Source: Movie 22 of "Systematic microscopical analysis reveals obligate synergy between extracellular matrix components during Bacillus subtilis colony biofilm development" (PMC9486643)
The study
The authors use time-lapse confocal imaging to follow colony biofilms of B. subtilis NCIB 3610 growing on agar, and compare them with otherwise isogenic strains lacking genes for components of the extracellular matrix.

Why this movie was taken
It belongs to a set viewing each strain at the biofilm-agar interface, from below through the agar, in a region close to and just interior of the expanding edge. The label reads tapAtasA: a double deletion lacking TasA, a matrix fibre protein, and TapA, which may anchor TasA to the cell. About 20% of the founding cells express GFP constitutively and 80% are unlabelled; brightness in this single greyscale panel is GFP, used for contrast. A similar set was filmed at the biofilm-air interface; the view is assigned from the caption. The printed clock, giving biofilm age, runs from 12 h 0 min to 26 h 42 min at 30 °C; frames are apparently 18 min apart. Scale bar 100 µm; field about 890 µm wide.

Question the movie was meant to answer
How does the biomass at this interface change over time, and does it move, and if so in what direction?

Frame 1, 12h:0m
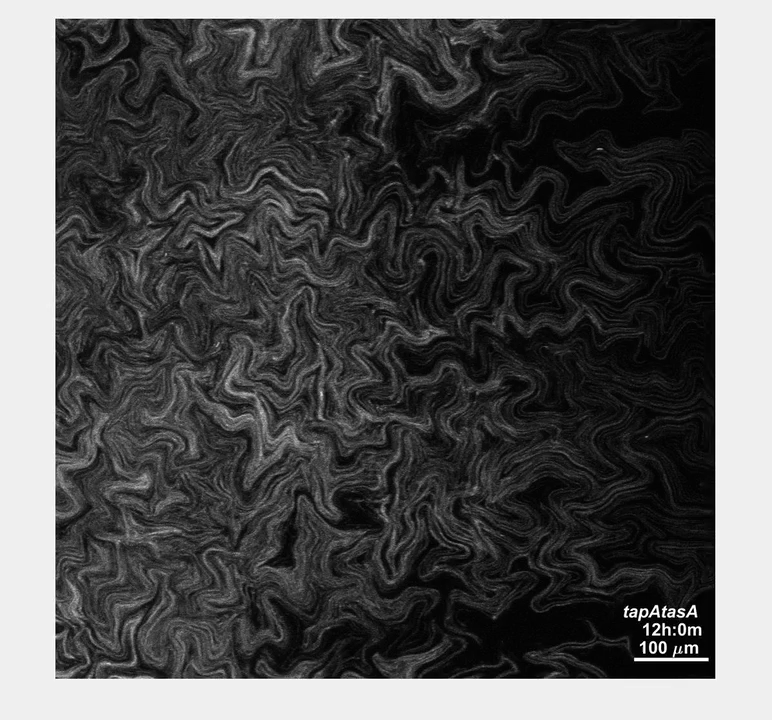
At the base of this colony, *B. subtilis* is growing as long chains of sister cells that stay joined end to end after division. In this species, biofilm cells typically turn down motility and the autolysins that separate sisters, and secrete a matrix of exopolysaccharide, TasA fibres and the surface hydrophobin BslA. This strain lacks TasA and TapA but should still make the other two, so the movie asks how biomass at the agar accumulates and moves without the fibres.

At 12 h the chains already cover most of the interface as bundles of parallel strands, folded into tight meanders and hairpins. Chaining and bundling therefore do not require TasA. The folds probably arise because every cell along a chain elongates while neighbours and agar friction confine it, so the chain buckles. GFP is constitutive and inherited, so the bright strands trace labelled founders' descendants. The dark pockets between them are probably unlabelled kin, though gaps cannot be excluded.

Strands are dense and bright on one side, and dimmer and more separately resolved on the other. The dimmer side is probably nearer the expanding edge, where the biomass is thinner, although a tilted focal plane could add to the gradient. One frame cannot reveal motion; displacement of these folds will.

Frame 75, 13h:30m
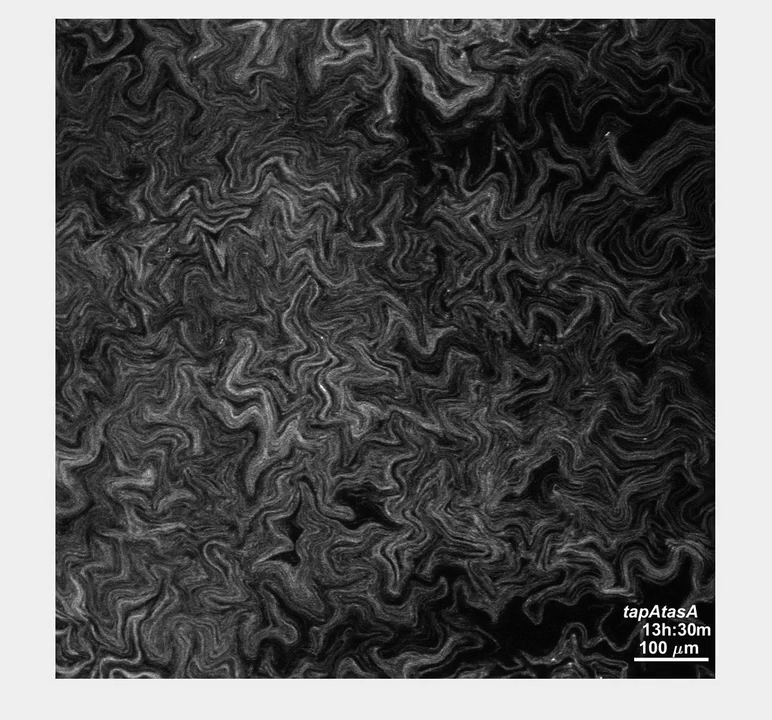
The edgeward cells are still being carried outward, and then their chains take up further growth by folding in place. In the outermost 100 µm or so of the field, nearest the colony edge, the chains move outward together by roughly 25 µm relative to the interior during the first hour, fastest at the start; by 13 h 30 min this flow has nearly stopped. Just behind that band the net outward shift is only a few micrometres and local directions are mixed, as long, gently curved strands become tighter meanders and one broad arch steepens around its dark pocket. Labelled biomass there is also about twice as bright, consistent with more cells filling the interface, although focus varies over these frames.

On the dense side, the same hairpins persist with hardly any displacement relative to one another. Cells there have either slowed, perhaps as nutrients are depleted, or are sending new biomass upward, out of this optical plane; GFP cannot distinguish these.

This gradient supports placing the sparser side nearer the edge: biomass close to the free margin can still be pushed outward, while biomass behind it is held by friction or adhesion at the agar and by its neighbours, so it buckles. In another chaining *B. subtilis* strain, friction is likewise enough to localise buckling (PMC6533293). Both outward flow and buckling therefore proceed without TasA and TapA.

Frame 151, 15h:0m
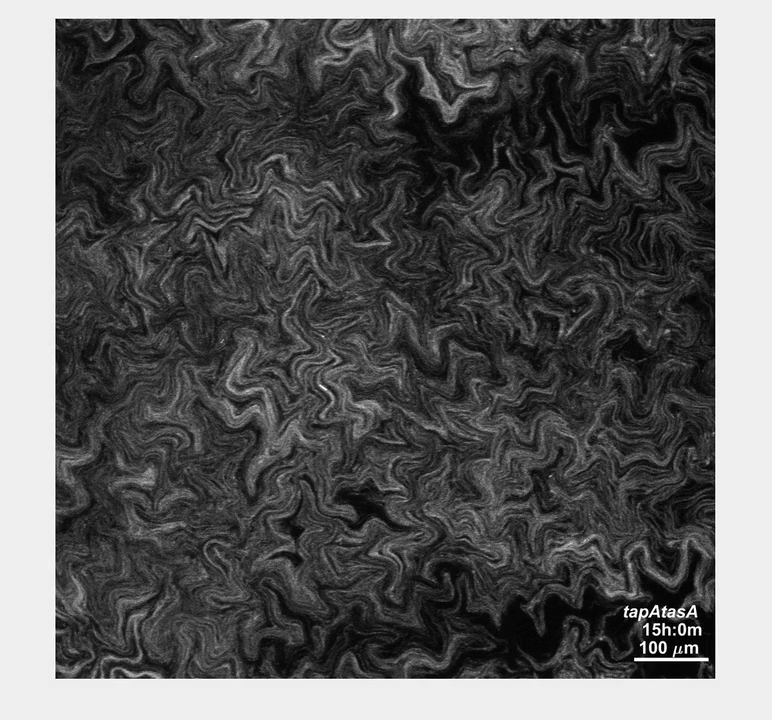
Chains on the edgeward side are approaching the folded, nearly immobile state that the interior already held. Over the first hour or so their loose arches tighten into sharp, closely spaced pleats, and then they shift little in the last half hour. Growth in this layer has probably slowed, or the folds have jammed against each other so that further elongation sends cells upward, away from the agar.

Interior hairpins keep their shapes and positions almost unchanged, so arrest seems to have reached the older biomass first and then spread toward the edge. A local nutrient decline or accumulating crowding could each produce that order.

One dark pocket narrows to a slit as neighbouring bundles press in, while another opens nearer the edge. Shrinkage suggests that the first was partly empty, or that its unlabelled cells were squeezed out of plane; filling by growth alone would resist closure. Displacements remain local, with no coherent flow in either direction.

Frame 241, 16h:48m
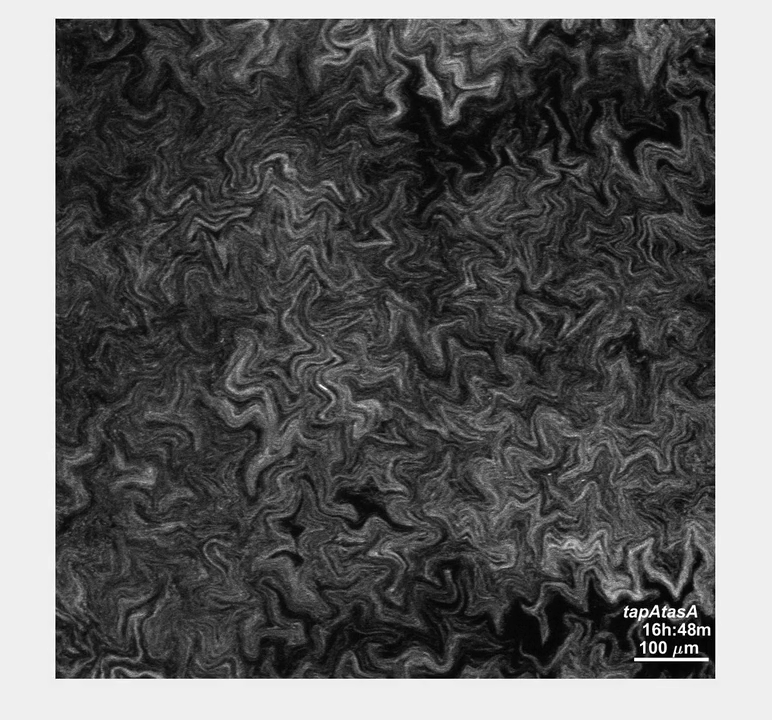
The chains nearest the edge are still elongating slowly, so the arrest described at 15 h is incomplete there. Their rounded bends sharpen into narrow pleats and V-shaped folds, with crests and troughs creeping by a few micrometres, up to about ten, while neighbouring folds move less. Labelled strands there also look brighter and more tightly packed, with GFP in the outermost part rising by almost half, consistent with continued local compaction. The reshaping slows towards the end of the interval.

Deeper in the colony, hairpins and the star-shaped dark pockets keep their outlines, so the biomass at the agar is essentially locked in place. If these pockets were empty, growing neighbours should have invaded them; their persistence fits either unlabelled kin filling them or arrested growth around them. GFP dims slightly on the interior side while the edgeward side brightens, which argues against uniform bleaching; lower cell activity or a focal tilt could explain it. Under the local folding, the edgeward biomass as a whole also creeps outward by 2-3 µm relative to the interior, far less than in the first hour. Without TasA and TapA the base therefore still yields slightly toward the free margin, but mostly deforms locally rather than sliding as a sheet.

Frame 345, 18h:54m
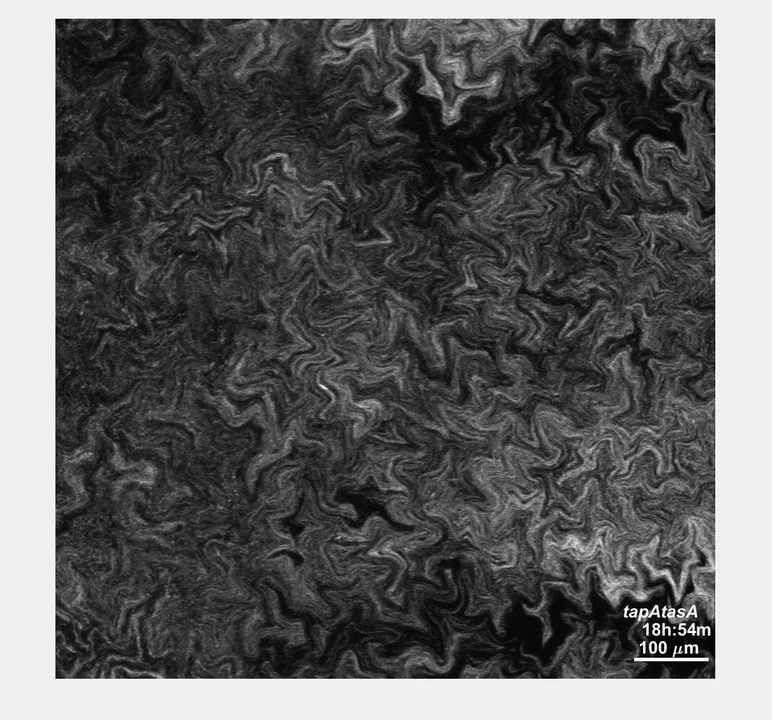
The base of the colony is now almost fully arrested, and the two regions differ more in what happens to their cells than in movement. Toward the edge, the last elongation only steepens existing folds: one V-shaped bundle narrows, and a few unlabelled pockets pinch into slits, mostly within the first hour or so. Labelled cells there keep brightening, by about a fifth in the outermost part, so biomass or GFP per cell is still accumulating. The surrounding folds shift by only 2-3 µm, with a faint shared outward component of about 2 µm and no inward movement. A static base need not mean that growth has stopped: in another chaining *B. subtilis* biofilm the centre became stationary while its GFP showed that growth had not slowed (PMC6533293).

In the interior, labelled strands dim and lose their crisp parallel texture, becoming grainy, although the larger folds remain recognisable where they were. This continues the earlier dimming. Individual cells along the chains may be losing GFP as starvation, oxygen limitation, lysis or early sporulation sets in, or chains may be fragmenting; a focal shift on that side is also possible. GFP alone cannot separate these. One small star-shaped pocket also narrows slightly, so interior folds still relax a little.

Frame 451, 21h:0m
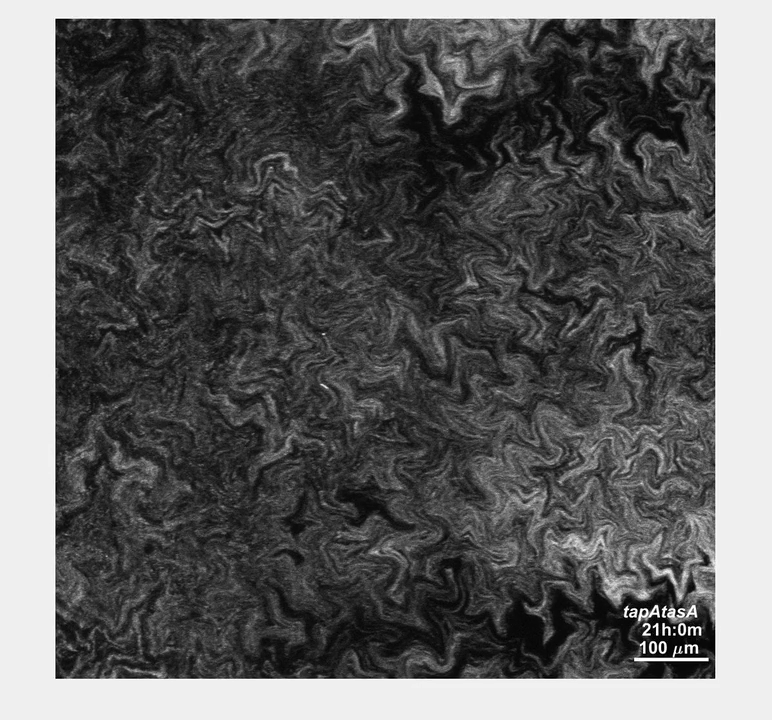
The folded layer at the agar is now essentially stationary, while the change in its labelled cells spreads from the interior into the middle of the field. On the edgeward side, V-shaped bundles, hairpins and unlabelled pockets hold their shapes, and the residual outward creep falls below about 1 µm in two hours, so the elongation that reshaped folds has nearly stopped. GFP there still rises slightly. Any further colony expansion probably comes from cells at the margin or in layers above.

In the middle, labelled strands gradually fade and turn grainy. One bright bundle dims until only a short, sharp, rod-like segment stands out. That sharpness argues against defocus as the whole explanation and suggests that cells differ in how much GFP they keep, perhaps as some starve, lyse or sporulate. The fading follows the same interior-to-edge order as growth arrest, which fits a shared cause such as spreading nutrient or oxygen limitation, though GFP cannot establish it.

The deepest biomass has meanwhile stopped dimming and brightens slightly, although its texture stays grainy. Irreversible loss of labelled cells, or simple bleaching, therefore does not explain the earlier fading on its own. From about 19 h 30 min, a few small rounded dark spots also open in the interior, reaching about 10 µm by 21 h and in one case about 15 µm. They cut across strands that do not move, unlike the angular pockets pinched between buckled bundles.

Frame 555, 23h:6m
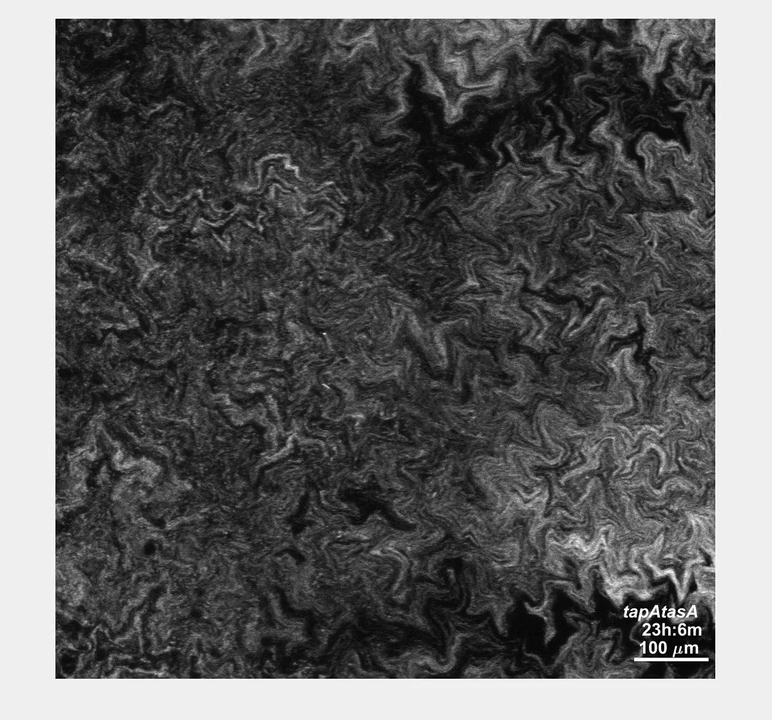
The folded chains at the agar remain locked in place while rounded gaps multiply in the older biomass. Toward the edge, hairpins, V-shaped bundles and unlabelled pockets stay where they were, moving less than a micrometre, so there is no inward or outward flow.

The fading has moved on: it is now clearest between the middle of the field and the edgeward side, where labelled strands dim and begin to look grainy, and the sharp rod-like segment noted earlier also dims. Behind it, the middle levels off and the deepest biomass brightens by several per cent, but without regaining its parallel texture. A dip in GFP that passes outward and is followed by recovery points to a change in cell state or in the optical path moving through the colony, rather than steady bleaching.

In the interior, the rounded dark spots first seen before 21 h widen, the largest to roughly 15-20 µm, and many smaller ones of about 10 µm join them. They are many cells wide and lack the angular outlines of pockets pinched between buckled bundles, so folding probably did not make them. Clusters of cells may have lysed there, or the base may have lifted off the agar over a small fluid or gas pocket. GFP loss alone cannot distinguish these.

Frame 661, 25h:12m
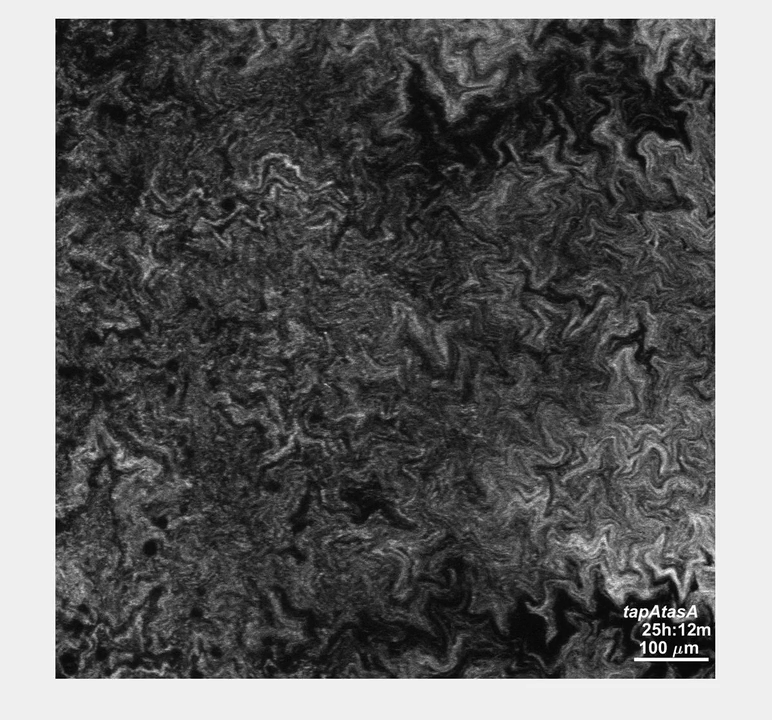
Rounded gaps keep opening and widening in the older biomass at the agar while its folds stay put. The spots seen at 23 h darken and grow, typically from about 11 to 14 µm, with the largest widening to nearly 25 µm, and several new ones appear nearby. They stay in place and do not visibly push the surrounding strands aside, so cells there have probably lysed or lifted out of the focal plane over fluid or gas; GFP cannot tell which.

Around the spots, interior strands continue to brighten, so bends and bundles stand out more strongly against the dark gaps. Their fine texture remains broken into short, crinkled pieces, however, so the parallel order of the chains has not returned. The gain could reflect GFP building up in cells that no longer dilute it by dividing, better oxygen supply for GFP maturation, or a change in how the layer transmits light; one reporter cannot separate these.

Toward the edge, the outermost labelled cells reach their brightest around 23 h 40 min and then begin to dim, and the grainy texture spreads outward. The dimming has thus reached the youngest biomass in view. Hairpins and unlabelled pockets hold position, so even as it deteriorates, this base without TasA and TapA shows no inward or outward flow.

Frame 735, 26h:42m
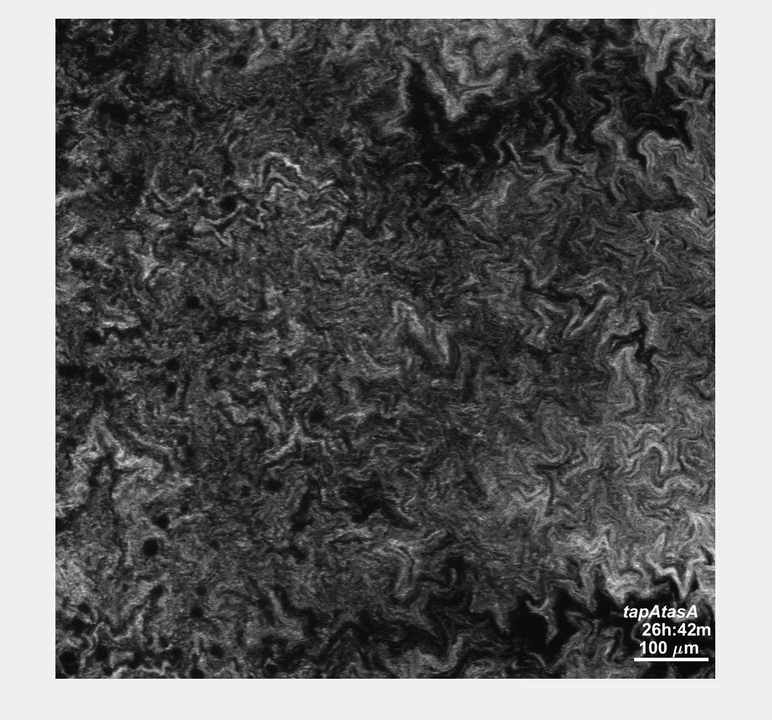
The base of the colony stays locked in place while the rounded gaps in its older biomass deepen. Few new sites appear: most of this interval's change is that existing gaps darken and widen by a micrometre or two, to a typical 16 µm and at most about 26 µm. One interior spot that was faint at 25 h 12 min becomes distinctly dark. Neighbouring strands are not visibly displaced, which still fits local lysis or detachment from the agar. The gaps stay almost entirely on the interior side, following the same age order as arrest and dimming.

Toward the edge, labelled chains dim slightly and the grainy texture creeps outward, while interior strands go on brightening, so the contrast between old and young biomass is shrinking again. Hairpins and V-shaped bundles keep their positions.

Across the movie, biomass without TasA and TapA was carried outward by tens of micrometres only near the edge and only in the first hour or so, then folded locally, crept outward by a few micrometres until about 19-21 h, and stopped. No part of it moved back toward the interior. A *bslA* colony from the same study, filmed over the same hours, first moved outward and then drew its interior inward by roughly 80 µm, so such a reversal would have been obvious here. Whether the fibres are what makes the difference cannot be read from this strain alone.

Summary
*B. subtilis* cells lacking TasA and TapA grow at the agar as chains of joined sisters, bundled side by side. At 12 h the interior is already densely folded, while edgeward chains form looser, longer curves. In the first hour, chains in the outermost 100 µm or so of the field move outward together by about 25 µm relative to the interior; this flow then stops, and to 15 h edgeward chains crumple into tight pleats, as expected if growth is confined by friction and neighbours. Interior folds barely move meanwhile. Slower sharpening near the edge, with a few micrometres of outward creep, fades out between about 19 and 21 h; thereafter the folds are locked. Arrest thus runs from older to younger biomass, probably through nutrient or oxygen depletion, jamming, or both.

GFP also changes in a front. Each zone brightens, peaks, then dims, and the peak moves outward at about 60 µm per hour, from the interior near 14 h to the edgeward side near 24 h. Strands turn grainy as the front passes, and from about 18-20 h the interior brightens again without regaining its texture. Declining activity, oxygen, sporulation or focus could contribute; bleaching or cell loss alone would not give the recovery. Rounded gaps open in the interior from about 19 h 30 min, multiply between 21 and 23 h, and widen to 26 h 42 min, probably through lysis or detachment.

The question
The movie answers this for one plane. Labelled biomass at the agar increases and compacts on the edgeward side until about 24 h, with most reshaping before 19 h. It moves outward near the edge between 12 and 13 h, then folds locally in mixed directions with a residual outward creep of a few micrometres. It never moves inward: after 21 h displacements relative to the interior are below a micrometre per two hours. These figures are relative to the interior, because the whole field also shifts by about 10 µm, probably stage or agar drift. By contrast, a *bslA* colony in the same study moves outward and then draws its interior inward by roughly 80 µm. The *sipW* and *epsH* colonies filmed over the same hours show no such reversal either, so its absence is not specific to loss of TasA and TapA. A single plane cannot show upward growth, and the role of the fibres still needs the wild-type movie.

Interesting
1. Rounded gaps, mostly 10–20 µm wide and up to about 26 µm, open among stationary interior strands. Similar gaps appear in the *sipW* and *bslA* colonies, so they do not depend on losing TasA and TapA together. They could be local lysis, detachment over fluid or gas, or lift-off where folds concentrate stress, as proposed for another chaining strain (PMC6533293). I am confident they appear, unsure why. Propidium iodide, a second constitutive reporter, reflection imaging and z-stacks would separate these.

2. Arrest, GFP dimming and the gaps all begin in the interior, and the dimming front moves outward steadily before GFP recovers behind it. One spreading limitation, such as oxygen or nutrients, could drive all three. The order is clear; the shared cause is a guess. Test with oxygen sensors, growth and sporulation reporters, altered nutrient supply, and reduced illumination to check bleaching.

3. Angular dark pockets between bundles persist for hours, some narrowing to slits. They may hold unlabelled kin or be voids shielded by jammed folds. Persistence is clear; contents are unknown. Labelling the other 80% with a second fluorophore would settle this, and varying agar stiffness or friction would test whether buckling shapes them.

